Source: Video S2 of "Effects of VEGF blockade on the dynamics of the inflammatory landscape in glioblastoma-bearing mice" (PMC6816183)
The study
The authors graft DsRed-expressing GL261 glioma cells into the cortex of triple reporter mice (Thy1-CFP//LysM-EGFP//CD11c-EYFP) and image through a cranial window by two-photon microscopy, testing how the anti-VEGF antibody bevacizumab affects innate immune cells.

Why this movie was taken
It is the treated half of a pair (Video S1 is untreated), filmed in an anaesthetised living mouse at day 28 after grafting. Bevacizumab (25 mg/kg) was given intravenously from day 14. Magenta: vessels (injected quantum dots). Green: LysM-EGFP, peripheral myelomonocytic cells (neutrophils, monocytes and their progeny). Yellow: CD11c-EYFP, a subset of microglia and dendritic cells. Red: DsRed tumour cells. Cyan (colour inferred): CFP in some neurons. Single panel; no printed clock or scale. The methods describe fast recordings at 0.2 Hz for 20 min, 150 to 180 µm below the dura; this movie probably is one, but this is not stated.

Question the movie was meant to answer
Where are LysM-EGFP cells relative to the vessels, how do they move, and how many are seen in the vessels under bevacizumab compared with no treatment?

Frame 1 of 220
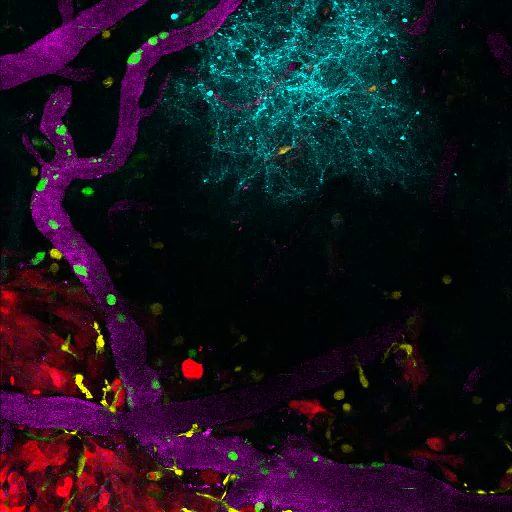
This is a living cortex bordering a glioma, where blood-borne myeloid cells meet a tumour under VEGF blockade. DsRed tumour cells pack against a branching, wide vessel network, probably venules, while CFP-labelled neurites form a dense arbor away from the tumour mass. Leukocytes normally leave blood by being captured on endothelium, rolling, arresting, crawling and crossing the wall, mostly in venules. Glioma VEGF makes vessels leaky and, in other tumours, can dampen endothelial adhesion molecules; bevacizumab could therefore alter both barrier and recruitment. The movie can test where LysM-EGFP cells sit and whether they roll, crawl or leave.

At this moment, two weeks into treatment, the vessels are perfused or at least filled with quantum dots, whose sharp edges show no obvious leakage. About a dozen LysM-EGFP cells lie in or against the winding vessel that runs to the tumour, and only a few lie outside. Their compact, intact outlines suggest slow or arrested cells, since freely flowing ones would be smeared into streaks; motion must confirm this. Smaller EGFP specks upstream may be cell fragments or partly sectioned cells. CD11c-EYFP cells are branched or elongated within the tumour and along vessels, as expected of microglia or dendritic cells, but rounder in the surrounding tissue.

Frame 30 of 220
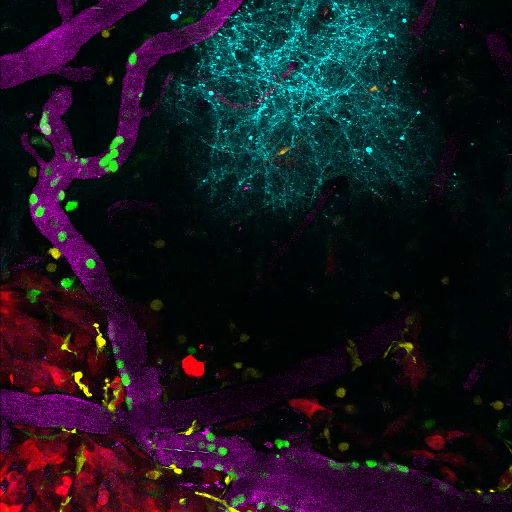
LysM-EGFP cells are trafficking along a venule-like network without most of them settling. Compact cells in the winding vessel are replaced between sampled frames, yet are not smeared, so most are probably rolling on endothelium: slower than free flow, but not arrested. Chains against the walls of the large downstream vessel fit this, as selectins normally hold rolling cells there. Groups seem to progress from the upper branch toward the junction and tumour, though individual identities are uncertain. Two sites at the bend resist this traffic. A cell on the outer wall stays from about frame 13 and creeps only one to two body lengths by now, while inner-wall cells hold for about ten frames before being replaced. This suggests firmer integrin-type adhesion or slow crawling. Intravascular numbers swing between about five and seventeen as waves arrive.

Outside, one cell changes shape and creeps toward the vessel wall, while another enters the tumour edge: amoeboid migration. A second brightens over several frames right beside the trunk's outer wall, then moves toward the tumour; it may have left the vessel or risen from another depth, because no wall crossing is resolved. Another EGFP cell appears beside the large vessel and stays there, reshaping. CD11c-EYFP cells stay put, and no clear quantum-dot leakage develops.

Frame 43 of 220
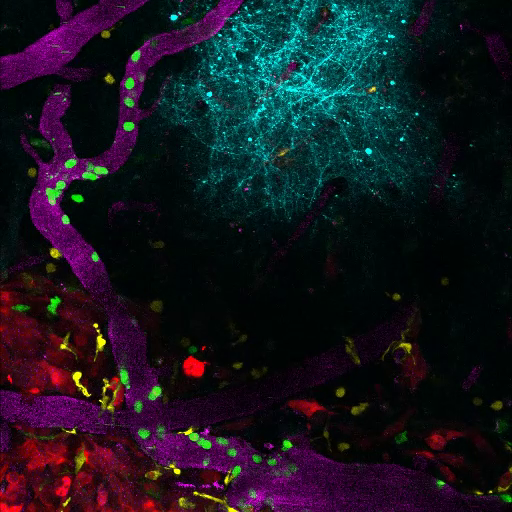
LysM-EGFP cells are still passing through this venule in waves, and few stay. A cluster clears the bend, others replace it from both upstream branches, and the next wave is now at the junction. The chain along the large vessel's wall has moved downstream and largely dispersed, supporting rolling rather than arrest. One bend cell holds for most of the interval, then is gone by now, so its adhesion was probably reversible: integrin bonds may not have matured, or passing cells dislodged it.

Elongated EGFP cells appear briefly away from the venule, near the neuronal arbor and beside a small vessel loop. If one cell accounts for the shift near the loop, it moves too fast for tissue crawling, so capillary squeezing is likelier.

Two extravascular cells change shape and move deeper into the tumour edge, showing amoeboid migration. The cell beside the bend drifts slightly away, so its earlier approach was not steady homing to the wall. No wall crossing is visible, and CD11c-EYFP cells in the tumour stay put.

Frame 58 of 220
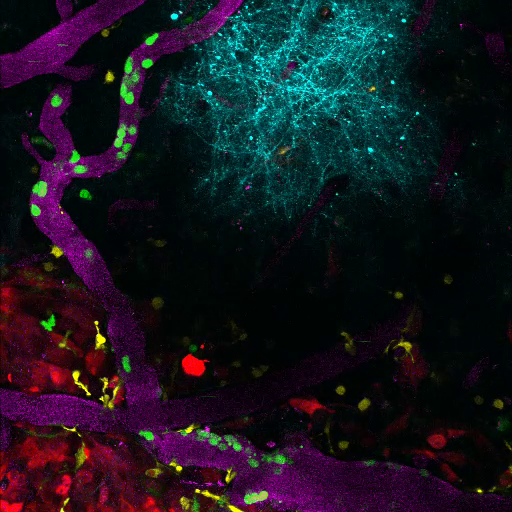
LysM-EGFP cells are still using this venule as a rolling route, and the bunching grows stronger. The wave at the junction passes the bend and thins out downstream, a short burst arrives from the stubby upstream branch, and a dense train then fills the long branch. Both branches drain into one trunk, which supports a venule. If identities hold, the train's front advances only a few cell diameters between views, which fits selectin-type rolling. Bunching may reflect surges upstream, or rolling cells helping to capture others, as neutrophils do elsewhere; this movie cannot separate these.

At the outer wall of the bend, two sites stay occupied over the last few frames, so cells may slow there, although replacement is possible. Neither site shows a cell crossing the wall.

Outside, the cell beside the bend changes shape and edges farther from the wall. Of the two amoeboid cells at the tumour edge, one remains and shifts slightly. The other thins and dims as it crawls away from the venule to the edge of the imaged field, so it is migrating out of view rather than disappearing. The EGFP cell beside the large vessel moves up to the vessel's edge and fades; leaving the focal plane or entering the vessel would look alike.

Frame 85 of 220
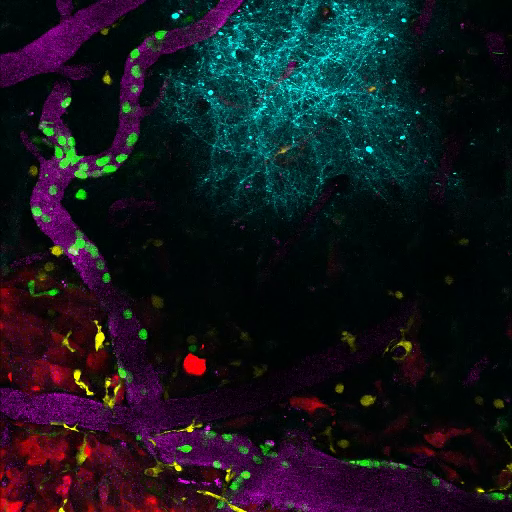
LysM-EGFP cell traffic in the venule intensifies, to about two dozen cells at a time, because both upstream branches now deliver cells together. Cells crowd where the branches merge, partly clear, then crowd again, so the crowding is probably transient slowing where two streams compete for wall space. A group also reaches the trunk below the bend, while chains pass along the large downstream vessel's wall. Not every cell is swept along: on the bend's outer wall one cell stays in place for more than a dozen frames, while a pale one beside it slides slowly off downstream. Since neighbours stream past, these two are probably held by stronger, integrin-type adhesion, one arrested and one crawling.

An elongated EGFP cell holds within the neuronal arbor for much of the interval, then disappears; it may have lodged briefly in a capillary, as neutrophils do elsewhere. Another leaves the small vessel loop sooner.

The extravascular cell beside the bend rounds up without continuing its retreat. The tumour-edge cell reverses toward the tumour margin, stretching into two lobes joined by a thin neck, as if squeezing between packed cells. One CD11c-EYFP cell slowly extends its arch into a near-ring. The core it surrounds carries faint quantum-dot signal like the neighbouring vessel, so it may be wrapping a vessel segment. No wall crossing or clear leakage is visible.

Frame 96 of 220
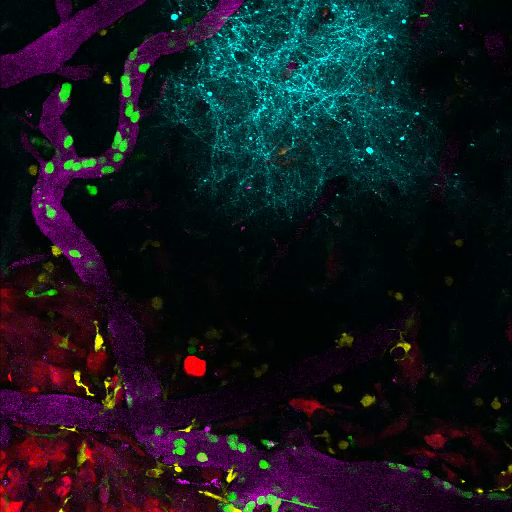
LysM-EGFP cells first clear the merge quickly, then pile up upstream of it, while two cells stay behind and show what firm holding looks like here. The earlier crowd slips past the bend and down the trunk, and a denser train fills the long branch, partly two cells abreast. Through this turnover one cell at the bend and another on the outer side of the merge each move less than a body length, although others pass them. That contrast fits integrin-type adhesion or very slow crawling rather than a stoppage of flow. By now the train has broken into clumps along the curve into the merge, and the trunk below the bend is nearly empty. Downstream, cells line a curved wall of the large vessel. A thin streak beside them probably marks a fast-flowing cell, which would support reading the compact cells as wall-bound.

Outside, the cell beside the bend elongates and resumes its retreat, about one cell diameter. The tumour-edge cell withdraws its side arm but keeps its two-lobed shape, with little net progress. The CD11c-EYFP cell keeps its near-ring with only small changes. No wall crossing is visible.

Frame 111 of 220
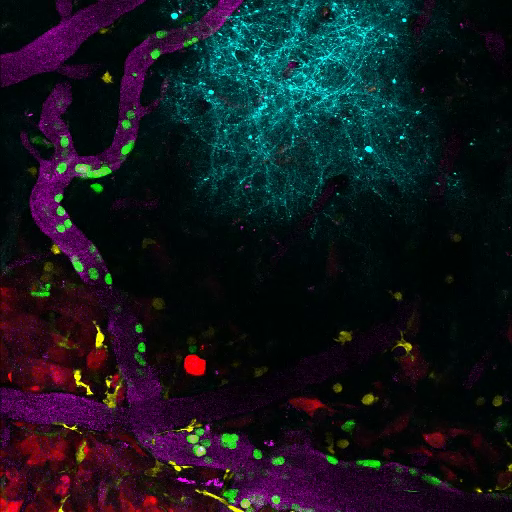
The LysM-EGFP pile-up above the merge proves temporary: most cells roll on as a pulse, and another follows. The crowd enters the merge, spreads down the trunk along the bend's outer wall, then largely clears, while a new train fills the long branch. By now that train has reached the merge, and cells again occupy the trunk down to its tumour-side stretch. Merging therefore slows traffic without trapping most of it, which favours reversible selectin-type bonds for the majority. The two held cells behave differently: the one at the merge lasts until mid-interval and is then lost in traffic, while the one at the bend creeps one to two body lengths downstream as whole pulses pass it. That fits integrin-dependent crawling.

Downstream, cells bunch near the large vessel's entrance. Some look elongated against its far wall, either flattened by adhesion or unresolved neighbours in line. A brief streak across the wide upper vessel, which shows no rolling cells, is probably a fast-flowing cell; that vessel may be an arteriole, or a vein with weaker adhesion.

Outside, the cell beside the bend keeps changing shape with little net travel, and the tumour-edge cell loses its two-lobed form and extends a bent arm. EGFP cells appear intermittently just outside the large vessel; an elongated one that leads into its wall may be arriving through a small side branch. No wall crossing is visible.

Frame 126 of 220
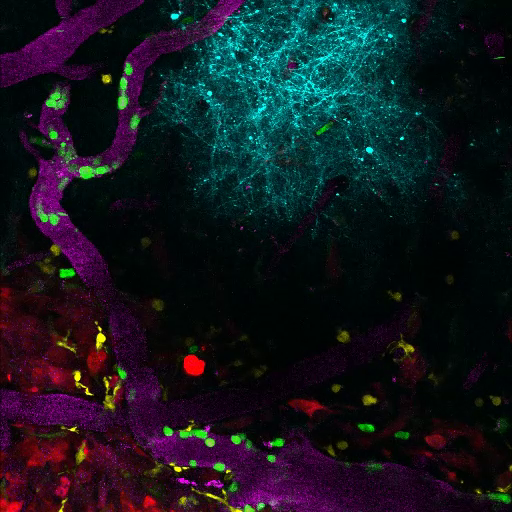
LysM-EGFP cell traffic through the venule falls into a lull, which leaves the slow cells in plain view, then resumes from both branches at once. The earlier pulse rolls out of the trunk, and the venule drops to about nine cells. One of them, on the bend's outer wall, stays throughout and creeps about two body lengths downstream, and a pair in the long branch barely advances. Their slowness without neighbours shows that crowding is not the only brake; integrin-dependent crawling is likely. Because almost everything else clears, intravascular counts here reflect supply plus a few held cells. By now a clump fills the stubby branch, a train lines the long one, and cells again gather at the merge and bend.

Outside, the tumour-edge cell reverses course, leaves the margin and crawls close to the venule wall, becoming compact; this could be a cue from the vessel or undirected search. The cell beside the bend turns away and fades as it shifts toward the small vessel loop, probably sinking out of the focal plane. Near the large vessel, one EGFP cell creeps about a body length alongside it and a second appears in the nearby tissue; neither is seen crossing.

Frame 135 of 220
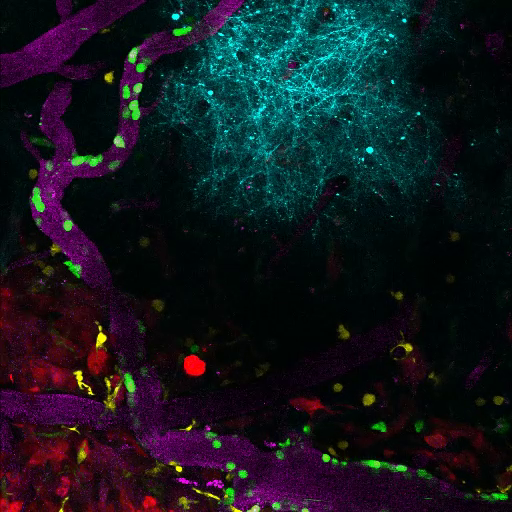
LysM-EGFP cells keep using the venule in two ways, and the held minority grows. The stubby branch empties its clump into the merge within a few frames, while the cell just below the bend continues its slow creep, only one to two body lengths over the interval. A second cell settles on the bend's outer wall early in the interval and moves less than a body length, even as a clump builds around it and partly disperses. A cell in the long branch barely advances as a new train, partly two abreast, closes in behind it. These slow cells are overtaken by rollers, so their adhesion is probably integrin-type, as in arrest or crawling. Downstream, a chain lines the large vessel along the wall that borders scattered tumour cells.

Outside, the tumour-edge cell crawls the remaining distance to the venule and spreads irregularly against the wall, perhaps in the perivascular space; entry into the lumen is not shown. A dim EGFP cell emerges at the end of the small vessel loop, about one to two body lengths from where the cell beside the bend faded, and may be that cell at a deeper level. Two EGFP cells beside the large vessel change shape and move about a body length. The CD11c-EYFP arch changes little.

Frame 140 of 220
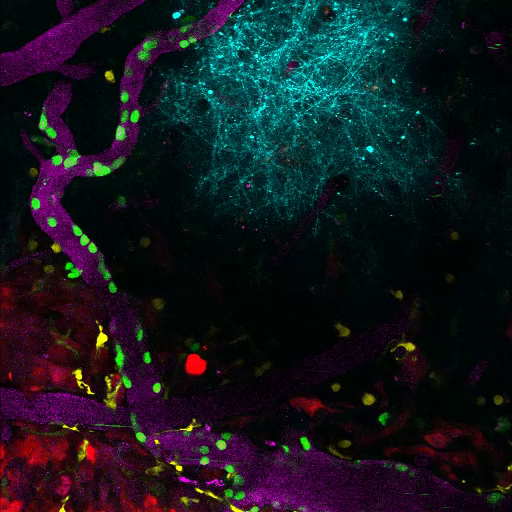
The venule still carries two populations of LysM-EGFP cells at once: rollers that sweep through, and a few tightly held cells that they overtake. The dense train from the long branch reaches the merge within a couple of frames, and cells then spread down the trunk to its tumour-side stretch, where they line both walls. Meanwhile two cells on the bend's outer wall and, if identities hold, the slow cell just below the bend each shift by no more than about one body length. Because neighbours roll past in the same vessel, their slowness probably reflects stronger, integrin-type bonds rather than a flow stoppage. Many arrivals follow the inner wall of the bend, perhaps because streams from the two branches stay partly separate after joining.

A new clump enters the stubby branch and slides slowly toward the merge. Downstream, the chain on the large vessel's wall largely clears.

The former tumour-edge cell keeps reshaping against the outside of the venule, without visibly entering it. The dim cell at the small loop brightens but hardly moves. The CD11c-EYFP arch still surrounds its core, which keeps a faint quantum-dot signal.

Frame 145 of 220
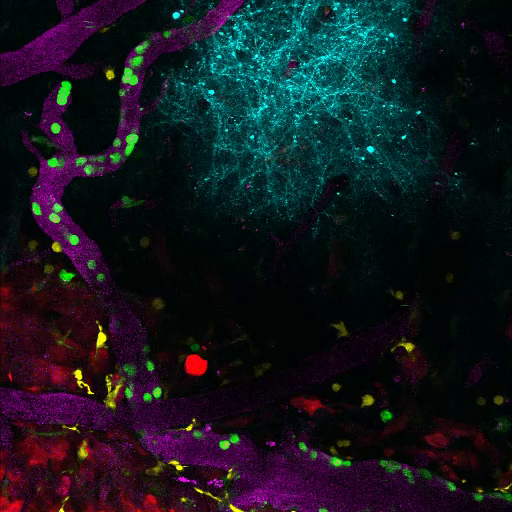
The venule delivers another synchronized LysM-EGFP pulse, and the bend again acts as a temporary holding site. The stubby-branch clump and the long-branch train meet at the merge, and cells pack tightly against the bend's outer wall, then mostly disperse within about two frames; an apparent brief standstill is a repeated image, not arrest. One outer-wall site was occupied before, during and after the crowd, so a firmly held cell may slow or help capture rollers, although its identity is lost in the crowd. The slow cell below the bend can no longer be followed confidently. By now new chains fill both branches.

Downstream, the chain rolls along the large vessel's wall, while cells on the opposite side thin out.

Outside, the dim EGFP cell stays at the small vessel loop throughout, hardly moving, and stretches along it by now. Lingering this long is slower than capillary transit, so it is probably lodged in the loop or lying against its outside. The former tumour-edge cell flattens, then compacts, still outside the wall. The CD11c-EYFP arch shows no lasting change.

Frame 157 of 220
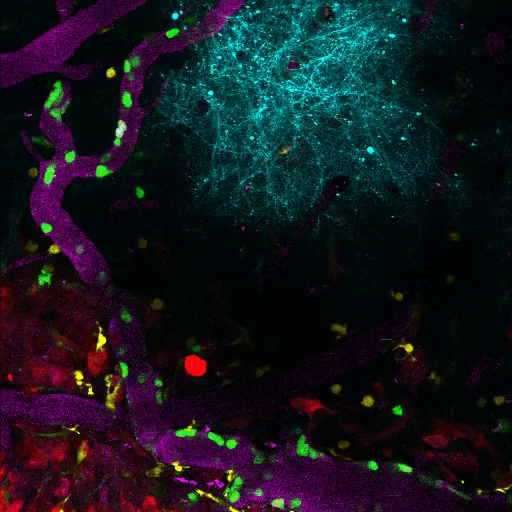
The venule now shows its two modes of LysM-EGFP traffic most clearly, because one cell on the bend's outer wall can be followed throughout. It slides smoothly downstream about two body lengths while an entire pulse crowds the merge, passes it and runs down the trunk. That steady creep fits integrin-dependent crawling or very slow rolling, and shows that crowds need not dislodge a held cell. By now the trunk is sparse, while the stubby branch holds a new clump, its cells stretched along the wall. Downstream, cells bunch on the large vessel's wall, with one site occupied over the last few frames.

The former tumour-edge cell spreads ragged protrusions and crawls away from the venule, so its contact was probably exploratory. The cell at the small loop brightens, rounds up, then creeps just beyond the loop's quantum-dot outline, which is too slow for capillary flow. It could be leaving the capillary, but extravasation is not the simplest reading: it appeared where the cell beside the bend had sunk from view, so it is more likely that same tissue cell passing the loop and rising back into focus.

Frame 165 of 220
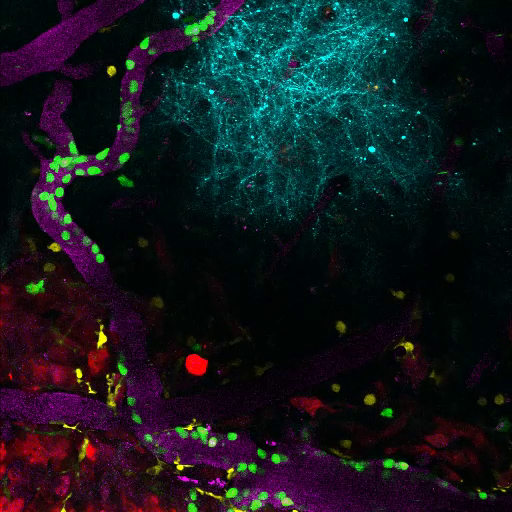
The venule turns over LysM-EGFP cells faster than the earlier few-diameters-per-view estimate allowed. Clumps from the stubby branch repeatedly enter the merge, and the trunk is nearly clear before a dense crowd fills it well beyond the bend within one frame. That jump fits fast rolling or brief detachment and recapture, though individual cells cannot be matched. Against this traffic, one site on the bend's outer wall stays occupied from just after the interval begins, probably by a firmly adherent cell. The crawler below it is lost, so it may have detached. Downstream, cells crowd the large vessel's wall, then spread out, so retention there is also mostly temporary.

Outside, the cell from the small loop crawls steadily toward the long branch for one to two body lengths, elongating as it goes. That is tissue migration, and its path leads back toward where the earlier cell beside the bend had been. A second cell appears only briefly at the loop, fitting capillary transit. The former tumour-edge cell continues away from the venule, into the tumour margin.

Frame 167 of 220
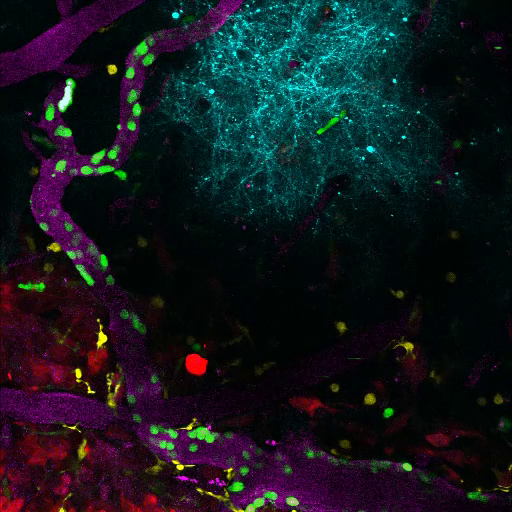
The venule sheds its LysM-EGFP crowd almost at once, which exposes the cells that truly hold. The crowd clears the merge and bend between two successive frames, and fresh cells then line both trunk walls. The bend's outer-wall site empties too, so the firm adhesion I inferred there was reversible. By contrast, three cells approaching the merge, and a pale-cored one within it, advance about a body length or less, fitting crawling or strong integrin-type bonds. A pale cell on the large vessel's wall also stays.

The stubby branch delivers a new group including one very bright, elongated body with signal in several channels. It may be a cell aggregate or a quantum-dot-laden cell, but detector saturation or bleed-through could explain it.

Outside, the cell that crawled from the small loop reaches the long branch's outer wall, without visible entry. The former tumour-edge cell stretches. An EGFP cell elongates within the neuronal arbor, fitting capillary squeezing.

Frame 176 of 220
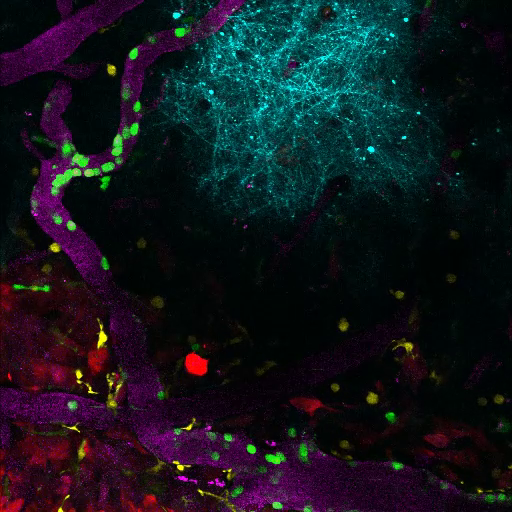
The venule again separates rollers from crawlers, and this time one crawler can be followed with fair confidence. A pale-cored LysM-EGFP cell on the inner side of the long branch advances only one to two body lengths while cells beside it reach the merge and leave, fitting integrin-dependent crawling. Cells at the bend's outer wall clear abruptly near the end, just as a packed chain rounds the inner wall of the merge. The very bright body slides down the stubby branch with the rollers, then disappears from the merge as two bright spots appear far downstream. If these are its pieces, a loosely bound aggregate probably broke up and was swept away.

In the vessel that runs from the tumour side across the trunk, one EGFP cell holds its place over the last few frames while a thin streak passes near it. Flow there is fast, so this is probably true arrest.

Outside, the cell at the long branch creeps along its outer wall, reshaping without entering, so this looks like perivascular patrolling. The arbor cell stretches, then vanishes, fitting brief capillary lodging. The tumour-edge cell thins into a dumbbell, as if squeezing through a tight gap.

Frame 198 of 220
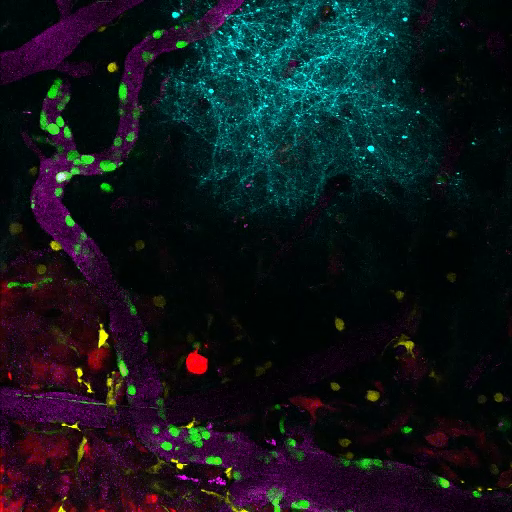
The venule stays in steady delivery, and several LysM-EGFP cells now take the shape of cells held against flow. Elongated cells fill the stubby branch, reach the merge and line the trunk's outer wall, then fresh cells replace them. In the stubby branch one teardrop-shaped cell holds almost in place for about ten frames, its tail drawn out upstream; it then slips about a body length downstream and loses the tail. Bonds stretched by shear would do this: in rolling neutrophils elsewhere, a breaking rear tether lets the cell jump forward (PMC4928115). Another teardrop cell sits briefly on the bend's outer wall, and one on the outer side of the merge also lingers, so rollers pass several firmer adhesions.

Bright multichannel bodies recur, first in the trunk and now at the merge, so my break-up of one aggregate was probably separate cells passing. The cell held in the fast vessel crossing the trunk stays a few frames more, then leaves, making its arrest brief. Downstream, cells cluster at the large vessel's entrance.

Outside, the cell beside the long branch retracts its protrusions and rounds up with almost no travel, so its patrolling has paused. The tumour-edge cell remains thinly stretched. No wall crossing is visible.

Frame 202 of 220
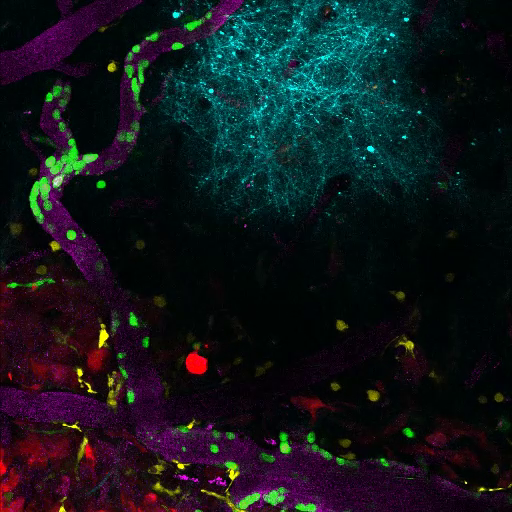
The merge now shows slow crawling and fast turnover in the same place. The bright multichannel body there creeps steadily by just under a body length along the inner wall, while LysM-EGFP cells from the stubby branch pack around it and others run through the trunk. Because it advances a little in nearly every frame as neighbours overtake it, it is probably crawling or rolling very slowly on integrin-type bonds, rather than arrested or simply carried past. Its late elongation suggests shear pulling on the cell, or neighbours pressing on it.

At the bend's outer wall, only a small EGFP speck persists until a curved chain of flattened cells appears there within one frame step. That fits rapid rolling or recapture, perhaps helped by the crowd; lasting adhesion is not shown. A fresh train has meanwhile filled the long branch. The cluster at the large vessel's entrance disperses, so that adhesion was temporary, while cells gather along its wall.

Outside, the rounded cell beside the long branch stays with little travel, and the tumour-edge cell remains thinly stretched. Neither is seen crossing a wall.

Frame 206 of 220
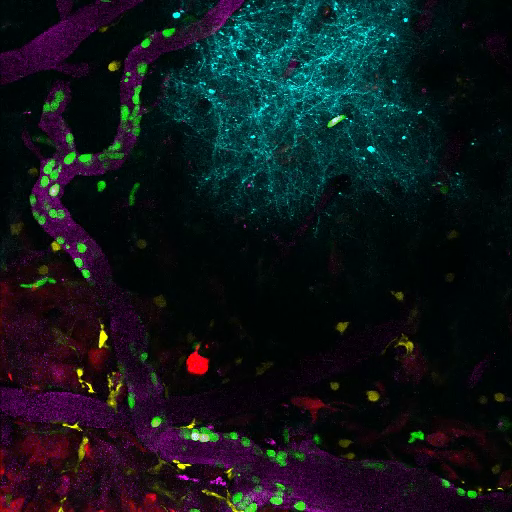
The venule clears its crowd by rolling rather than by retaining it, and its slowest LysM-EGFP cell keeps creeping. The flattened chain on the bend's outer wall is gone within one frame step, as a clump appears lower in the trunk, so those bonds were weak or quickly broken. The bright multichannel cell at the merge slides a little under one body length downstream as neighbours pass, fitting crawling or very slow rolling. An apparent pause midway is a repeated image. Fresh cells from both branches then refill the bend. Downstream, a bright pair joins a chain on the large vessel's wall.

Slender EGFP cells appear suddenly in the neuronal arbor and in the tissue beyond the venule, probably in transit through capillaries.

Outside, the tumour-edge cell shortens from its far end toward the venule, consistent with rear retraction. The rounded cell beside the venule hardly moves, and one near the large vessel becomes lobed and shifts about a body length. No wall crossing is visible.

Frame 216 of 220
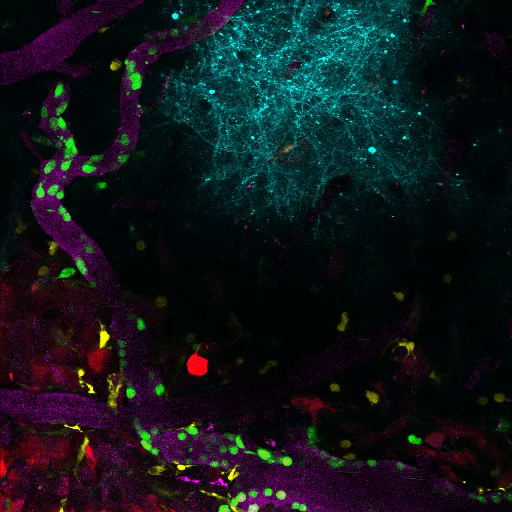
The venule empties one LysM-EGFP pulse and takes in the next, and the bright multichannel cell gives a clear crawling track. It slides about two body lengths from the merge into the trunk while rollers clear around it and a dense train reaches the merge. That slow progress supports integrin-dependent crawling or very slow rolling. It cannot be identified confidently by now, having detached or lost its pale core. A second cell settles on the bend's outer wall and moves less than a body length while the next pulse goes by, becoming teardrop-shaped with its tail upstream, which fits firm adhesion strained by shear. Two apparent pauses are repeated images. The long branch has thinned, while the stubby branch refills.

Downstream, cells spread from clumps into a single file along a curved wall, fitting rolling in contact with endothelium.

Outside, the tumour-edge cell retracts its long rear, compacts and returns to the venule, its body against the wall without visible entry. Its contact is therefore repeated, though a vessel-derived cue remains a guess. The rounded neighbour briefly elongates without net travel. The slender cells seen earlier vanish quickly, supporting capillary transit. The CD11c-EYFP arch stays open on one side.

